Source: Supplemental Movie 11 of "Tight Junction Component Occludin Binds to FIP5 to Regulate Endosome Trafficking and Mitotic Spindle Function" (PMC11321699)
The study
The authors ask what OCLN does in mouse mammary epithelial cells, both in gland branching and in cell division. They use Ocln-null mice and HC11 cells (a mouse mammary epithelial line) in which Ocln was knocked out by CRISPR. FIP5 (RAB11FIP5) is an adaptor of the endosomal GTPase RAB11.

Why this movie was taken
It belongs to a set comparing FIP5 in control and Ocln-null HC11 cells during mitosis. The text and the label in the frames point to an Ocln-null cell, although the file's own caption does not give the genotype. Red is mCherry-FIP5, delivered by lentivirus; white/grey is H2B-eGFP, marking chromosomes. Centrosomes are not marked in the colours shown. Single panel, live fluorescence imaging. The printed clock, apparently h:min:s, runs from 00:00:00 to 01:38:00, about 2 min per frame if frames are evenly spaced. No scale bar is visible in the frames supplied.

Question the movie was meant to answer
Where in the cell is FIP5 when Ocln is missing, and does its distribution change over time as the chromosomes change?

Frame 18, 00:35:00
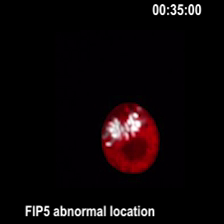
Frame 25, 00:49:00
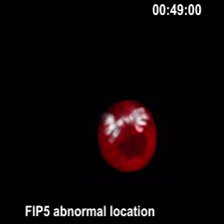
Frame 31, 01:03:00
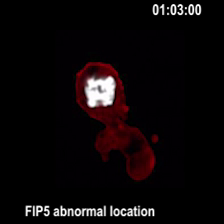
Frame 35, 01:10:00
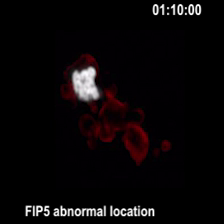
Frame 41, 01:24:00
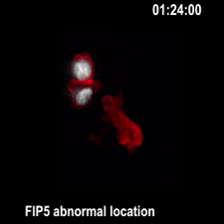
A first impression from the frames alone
The chromosomes are expelled in the direction they were already displaced, as if carried into a giant polar bleb. Seen: the chromosomes stay nearer the same end from 28 to 56 min. Between 56 and 63 min they move about half a former cell diameter further that way, almost wholly outside the previous outline, and sit in a new rounded lobe joined by a neck. Established: unequal polar cortical tension can drive bulk cytoplasm, and the spindle with it, into the weaker side. Inference: the early offset may mark or create a weak cortex, for example through chromatin-linked signals, and the spindle is then advected by flow rather than pulled. The companion control is also off-centre, so offset alone is not sufficient. Stage drift may add to the shift.

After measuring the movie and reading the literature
Chromosomes and half the cell part company
In one dividing mouse mammary cell lacking occludin, the off-centre chromosomes ended up in one lobe on roughly the side they already occupied while about half of the imaged cell area separated without DNA, but the movie cannot show whether they were carried into a bleb or the cell was pinched beside them.

The tests that would settle cause (cortical tension or myosin, flow tracers, poles, fixed marks) cannot be run on this file, so the mechanism is untested. What follows is geometry in one cell, with one weak second case.

The displacement is there. The movie has 15 time points, 7 min apart. From 28 to 56 min chromatin sat 12-15 px off centre on the same side. By 63 min its centroid had moved 33 px, half the former diameter, about 30 degrees from that offset and about 15 from the plate normal; 92-97% lay outside the old outline at ordinary thresholds, in a lobe with a 23-px neck. No fixed mark is visible. The best rigid fit of the outline is close to the chromatin shift, so movement of the whole cell may supply much of it; the neck and the opposite edge moving 12 px the other way cannot be drift.

Whether chromosomes were expelled into a bleb is open. Chromatin kept near its own cortex (about 22 to 30 px), while the far edge receded by 46 px along the plate normal but only 6 px along the earlier offset direction. Fig 7C'' appears to catch this cell slightly earlier, with a wide chromatin lobe and a smaller chromatin-free lobe, which favours a constriction beside the spindle. Against that, the lobes are equal in area at 63 min and the near cortex did advance. I give constriction about 45%, bleb advection 25%.

Over 8 cells, a chromatin lobe beside a large chromatin-free mass occurs in 2 of 4 Ocln-null cells and in 0 of 2 controls. The second, Movie 3, has weak, poorly focused chromatin, nearly still in the step but 12-14 px away by the next point. Its earlier, longer offset was on the opposite side, so offset direction matches in 1 of 2. Offset alone is not sufficient: the Movie 10 Control reached 0.45 R and the Movie 12 shFip5 cell 0.37 R and both divided. Movies 4 and 9 bleb at several sites. All examples were picked by the authors.

The paper shows the cell and counts abnormal divisions, but the passages I read do not analyse this geometry. Cortical softening near anaphase chromatin and shape instability are known, as is anaphase spindle protrusion in oocytes. What remains is a new example of a known kind.

Next: poles, myosin and substrate marks at 10-30 s in Ocln-null and control cells, scoring offset side against cut side.

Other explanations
1. First reader's view, spindle advected into a giant bleb over a weakened near pole: about 25%. For: direction within about 30 deg, near cortex advances, chromatin almost wholly outside the old outline; chromatin-linked cortical softening is known (PMC8490981). Against: Fig 7C'' shows no small bleb filling first, and Movie 3 chromatin hardly moved in the step. The 7-min step hides the order, so not excluded.
2. Anaphase elongation or astral pulling along the spindle axis: about 18%. For: shift about 15 deg from the plate normal, better than the offset direction. Against: neck lies outside both chromatin sets. Poles not labelled; may act with the others.
3. Stage or whole-cell movement as main source of the shift: about 6%. For: best rigid outline fit nearly equals the chromatin shift, no reference marks. Against: neck, opposite-edge movement.
4. Photodamage or a sick, over-expressing cell: about 6%. For: multi-site blebbing and diffuse bright red. Against: two nuclei reform.

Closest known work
Nearest opened: PMC8490981 (passages). Same: cortex near anaphase chromatin loses actin and softens; it cites Sedzinski 2011 for shape oscillations when polar relaxation fails, and Rodrigues 2015 and Kiyomitsu & Cheeseman 2012 for chromatin cues. Differs: no Ocln, and no half-cell separated without DNA in the passages read.
PMC6168559 (opened, passages): mouse oocyte anaphase spindle migrates into the near cortex and makes it protrude, F-actin driven. Same: off-centre spindle, same-side shift. Differs: meiosis, normal polar body.
PMC7401816 (abstract only): polar relaxation by dynein in C. elegans.
PMC3290711: tried, not available. Kiyomitsu & Cheeseman 2013 on asymmetric membrane elongation: a lead from memory, not returned.
Left as new: only the description of this outcome in Ocln-null mammary cells; no new mechanism.

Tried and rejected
Pure drift: a rigid shift cannot give the neck, but drift as a part of the shift stays open. Threshold dependence: fraction outside stable. Offset as sufficient cause: against; Movie 10 Control reached 0.45 R and the Movie 12 shFip5 cell 0.37 R without losing a half-cell (outcome by eye), and both became more central in anaphase (0.23 and 0.03 R). Larger later values in Movie 10 Ocln-null (0.58 R) and shScrb (0.45-0.54 R) come after anaphase onset, when one set is out of focus or dim, and were not used. Offset was not measured against an outline in Movies 3, 4 and 9. Absolute registration of Fig 7C panels: abandoned, panels re-centred. Movie 3 registration: scattered. Three literature searches aimed at known papers missed them.

